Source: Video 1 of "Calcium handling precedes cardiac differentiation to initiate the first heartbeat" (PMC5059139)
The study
The authors film live mouse embryos, freshly dissected and kept at 37°C, from the first visible cardiac crescent to the linear heart tube. They ask when and how heart function begins, and test the part played by calcium channels and exchangers. They stage embryos by crescent shape: stages 0 to 3, then linear heart tube. Stage 1 is an early crescent, about 300-370 µm wide (medio-lateral) and 75-95 µm thick (rostro-caudal), lying beneath the developing head folds.

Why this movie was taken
It is part of the basic description of the crescent, with no drug treatment mentioned. One stage 1 embryo (the paper's wild-type embryos are from C57BL/6 x CD1 crosses) is shown by differential interference contrast (DIC) in a single grey panel; there is no fluorescent marker, so only tissue texture and movement are visible. The two dashed outlines were added by the authors and mark lateral regions of the developing crescent, one on each side. 20x objective, 10 frames per second, 200 frames; printed clock 0 to 19 sec; played at 8 frames per second. Scale bar 100 µm.

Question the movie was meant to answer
Is there any contractile movement in the crescent at this stage, and if so where, how often, and how do the two sides compare?

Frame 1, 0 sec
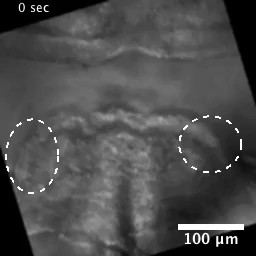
The early cardiac crescent is turning mesodermal progenitors into the first cardiomyocytes, at an age when the muscle machinery is probably still being assembled. It arches across the midline under the developing head folds, with a lateral arm on each side. The outlined arms span roughly 350 µm, which fits stage 1, and no looped or fused tube is present. The textured tissue caudal to the arch, split by a midline furrow, is probably the overlying head-fold and foregut region.

In working heart muscle, depolarisation lets calcium in through L-type channels and stores may release more; calcium binding to troponin lets myosin pull on actin, and exchangers and pumps then remove it. Gap junctions spread the excitation so that neighbours shorten together. A young crescent could have calcium activity before it has enough sarcomeres or coupling to move tissue.

The recording therefore asks whether the arms contract, how often, and whether left and right share a rhythm or run separately. DIC reports only displacement, so calcium activity without shortening would be missed. This single frame provides the reference position: both arms are in place as continuous tissue, but whether they are resting or contracting cannot yet be told.

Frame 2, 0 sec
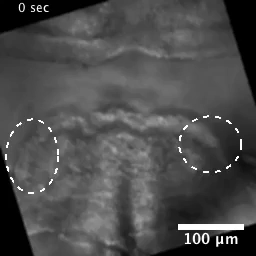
The crescent shows no measurable movement over this first tenth of a second, in either lateral arm or in the arch between them. This says little about the muscle, because the second frame is almost a copy of the first as the file is encoded, so a real displacement this early could be lost.

The arms could be resting between beats, held near the peak of one, or not contracting at all. Early cardiomyocytes also take a few hundred milliseconds to shorten and relax, so even a beating arm may move very little between two such frames. Judging between these needs frames spread over most of a second, and a comparison with the head-fold tissue, which has no heart muscle and so shows how much the whole embryo shakes.

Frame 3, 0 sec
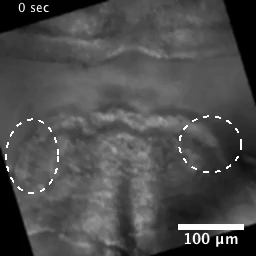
The arm with the distinct ridge begins to slide away from the midline, by about 0.1 µm, which probably is the start of recoil from a contraction that began before the recording. The shift is far below what the eye picks out and is still uncertain in these early, coarsely encoded frames, so direction is the only clue: muscle that is letting go returns laterally, while muscle that is shortening should draw the arm toward the midline.

The streaked arm on the other side moves no more than about 0.1 µm, and not in a way that shows a beat of its own. If the ridged arm is relaxing, calcium is being removed from its cells by exchangers and pumps, but DIC does not report that.

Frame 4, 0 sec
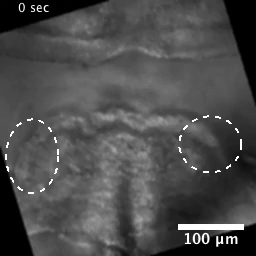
The ridged arm is relaxing: its tissue moves about 0.2 µm further from the midline within a tenth of a second, so it had been shortened when the recording opened. The streaked arm holds its position over the same interval, so the two sides are not in the same mechanical state, as they would be if stage movement were carrying the whole crescent.

Relaxation at this speed needs calcium to leave the cytoplasm so that myosin releases actin, and the stretched surroundings then pull the arm back out. The movement is a fraction of a micrometre, as expected if sarcomeres are few and the muscle is thin, which is why the outlines look unchanged to the eye.

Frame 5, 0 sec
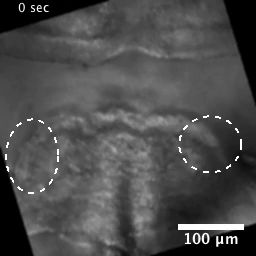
The streaked arm starts to contract just as the ridged arm finishes relaxing. Its tissue moves about 0.3 µm toward the midline in a tenth of a second, while the ridged arm slides another 0.2 µm outward. The head-fold tissue stays put, so the opposed movements come from the crescent itself.

Both sides can therefore already move tissue at this early stage, and they are out of step at this moment. Depolarisation and calcium entry in the streaked arm have probably just driven its myosin onto actin, while in the ridged arm calcium has largely been cleared. Two sides offset like this could be separate pacemakers, or one excitation reaching the ridged arm later. A single pair of movements cannot separate these.

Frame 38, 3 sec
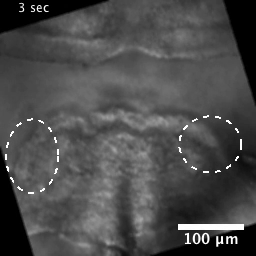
Both arms of the crescent beat steadily through these three seconds. The streaked arm contracts five times, about every 0.75 sec (80 beats per minute). The ridged arm follows each one by between 0.1 and 0.2 sec and is close to the peak of its fifth contraction at 3 sec, when the streaked arm is already letting go. Each contraction draws the arm's tissue toward the midline and slightly caudally, by 0.7 to 1 µm in the streaked arm and 0.5 to 0.7 µm in the ridged arm, and it springs back each time.

The outlines look unchanged to the eye only because the movement is so small. The head folds show nothing at this rhythm, so this is muscle shortening and not embryo shake; a faster tremor shared by the whole embryo is something else, probably vibration. One-to-one following with a steady delay fits a single rhythm spreading from one side to the other better than two separate pacemakers.

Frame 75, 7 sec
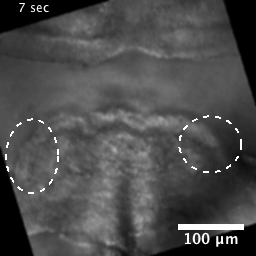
The crescent keeps beating at the same rate: between 3 and 7 sec the streaked arm contracts five more times, again about 0.75 sec apart. At 7 sec it is caught near the peak of the fifth, drawn toward the midline, while the ridged arm is only starting to move. The ridged arm completes four further contractions in this time, each after the matching one in the streaked arm.

The arch near the midline takes part as well. It shifts about 0.4 µm rostrally and toward the ridged side with every beat, almost together with the streaked arm. Either the excitation has reached muscle there, or contracting neighbours drag it; displacement alone cannot say which. All of this tissue returns to its starting length between beats, so calcium must be cleared within about half a second each time, and no tension is left behind.

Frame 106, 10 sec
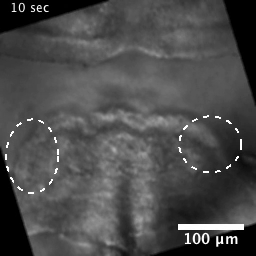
The ridged arm is near full contraction at 10 sec while the streaked arm is recoiling, the reverse of their positions at 7 sec. The fine streaks therefore look softer because that arm has just been pulled in and is sliding back out, within two tenths of a second of its peak.

The streaked arm has contracted four times since 7 sec. The ridged arm has completed four contractions and is in its next, still trailing by between 0.1 and 0.2 sec. The order has not reversed or slipped, which argues against two free-running pacemakers, because these would be expected to drift apart. It fits excitation that starts on the streaked side and travels along the arch through coupled cells, although a shared driver with a fixed delay on one side would look the same.

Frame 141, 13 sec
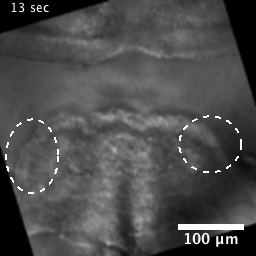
The streaked arm is starting another contraction at 13 sec, moving about 0.4 µm toward the midline in the last tenth of a second, while the ridged arm lies at its most relaxed. Since 10 sec the streaked arm has completed four beats and the ridged arm five, the first of them already under way at 10 sec.

The intervals stay between 0.7 and 0.8 sec, so the rhythm is regular to within the frame spacing. Each contraction of the streaked arm rises in about 0.2 sec, falls over a few tenths of a second and leaves a short pause. That is slow for a single twitch, as expected where calcium handling is immature, but the rhythm is already orderly. The furrowed midline tissue caudal to the arch barely follows the beat, so the force stays within the crescent and the tissue next to it.

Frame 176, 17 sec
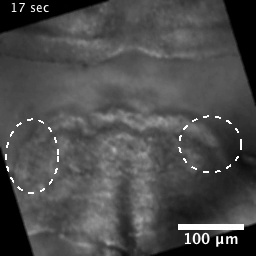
Both arms are between beats at 17 sec, the ridged arm having just relaxed and the streaked arm about to start again. Each has contracted five times since 13 sec, with the streaked arm first every time.

The muscle shows no sign of tiring or of staying tense: the streaked arm still moves about 1 µm per beat and the ridged arm about 0.7 to 0.9 µm, and both return to the same length. Calcium entry and removal are therefore balanced from beat to beat. The matching count on the two sides shows that every beat of the leading arm is followed by one in the other, with no dropped or extra beats, so any coupling between them is reliable as well as slow. DIC cannot show whether that coupling is electrical, through gap junctions, or partly mechanical pull along the arch.

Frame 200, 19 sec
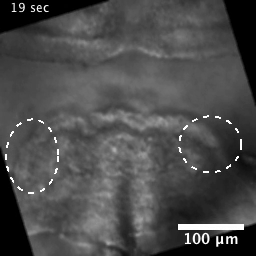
The crescent is still beating when the recording ends: each arm contracts three more times after 17 sec, and in the last frame the streaked arm is beginning another beat while the ridged arm is relaxed.

Over 19 sec each arm completes 26 contractions, about one every 0.75 sec (1.34 per second, 80 per minute). The ridged arm trails by about 0.18 sec throughout, and this delay varies by only about 0.01 sec. The two sides therefore share one rhythm with a constant order. The arms are roughly 270 µm apart, so if excitation runs along the arch it travels at about 1.5 mm per second, slow compared with mature heart muscle, as might be expected with few gap junctions and calcium-driven upstrokes. That mechanism is a guess. The movement itself, under about 1 µm in both arms, shows that working contractile machinery is present on both sides of this early crescent.

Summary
The early crescent is already beating. Both lateral arms contract about every 0.75 sec (1.34 per second, 80 per minute) from the start of the recording to the end, with 26 complete contractions on each side. Each contraction draws the arm toward the midline and slightly caudally, by about 0.9 µm in the streaked arm and 0.65 µm in the ridged arm, and the tissue recoils before the next. The arch near the midline moves about 0.4 µm with each beat. The head folds and the caudal midline tissue stay within about 0.06 µm at this rhythm, so the movement comes from the crescent. A separate, faster tremor shared by the whole embryo is probably vibration.

The streaked arm always leads, and the ridged arm follows by about 0.18 sec. In working heart muscle, depolarisation admits calcium, troponin lets myosin pull on actin, and exchangers and pumps then clear the calcium so the cell relaxes. The regular shortening and recoil show that some version of this cycle already runs here, but DIC does not report its molecular steps. The contractions are too small to notice by eye in single frames, which is why the crescent looks still.

A companion file from the same study shows what appears to be this embryo in the same recording with the calcium dye Cal-520 overlaid, although its listed caption calls it stage 0. In it, calcium rises at the same rate, first at the lateral end of the streaked arm, then along the arch and last in the ridged arm about 0.14 sec later, and in each arm before the movement.

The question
Answered. There is contractile movement, in both outlined arms and more weakly in the arch. It recurs at about 80 per minute with no dropped beats. The two sides are coupled one to one: the same rate, a constant order and a delay that varies by only about 0.01 sec. They are therefore neither independent nor simultaneous. The view does not state which arm is the embryo's left. In other early mouse embryos, a force probe found rhythmic force on both sides of the primordium when no movement could be seen by microscope (PMC4285868), so movement under a micrometre is plausible at this age. One embryo does not show how common this pattern is.

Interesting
1. One side leads every beat. The calcium in the companion file fits a wave that starts at the lateral end of the streaked arm and crosses the arch at roughly 1.5 to 2 mm per second. Confidence in the order is high; that gap junctions carry it is a guess. Lateral propagation of calcium transients has been reported in the mouse crescent (PMC5731822, citing earlier work). Cutting or uncoupling the arch should free the ridged arm to find its own rhythm, or silence it.

2. The arch near the midline shifts rostrally and toward the ridged side while the streaked arm is contracting. It could be shortening itself or being dragged. Calcium rises there too in the companion file, so its own muscle is probably active, but passive pull may add to it. Confidence is moderate. Blocking myosin while recording calcium would show what spreads without movement, and local ablation of one arm would test the pull.

3. The arms differ: the ridged arm moves less, and its movement follows its own calcium later, by about 0.07 sec against 0.04 sec. This could mean fewer sarcomeres or a stiffer setting, but tilt or focal depth could also reduce the visible movement. Confidence is low. Three-dimensional imaging of cardiac troponin with left and right recorded, in several embryos, would test it.

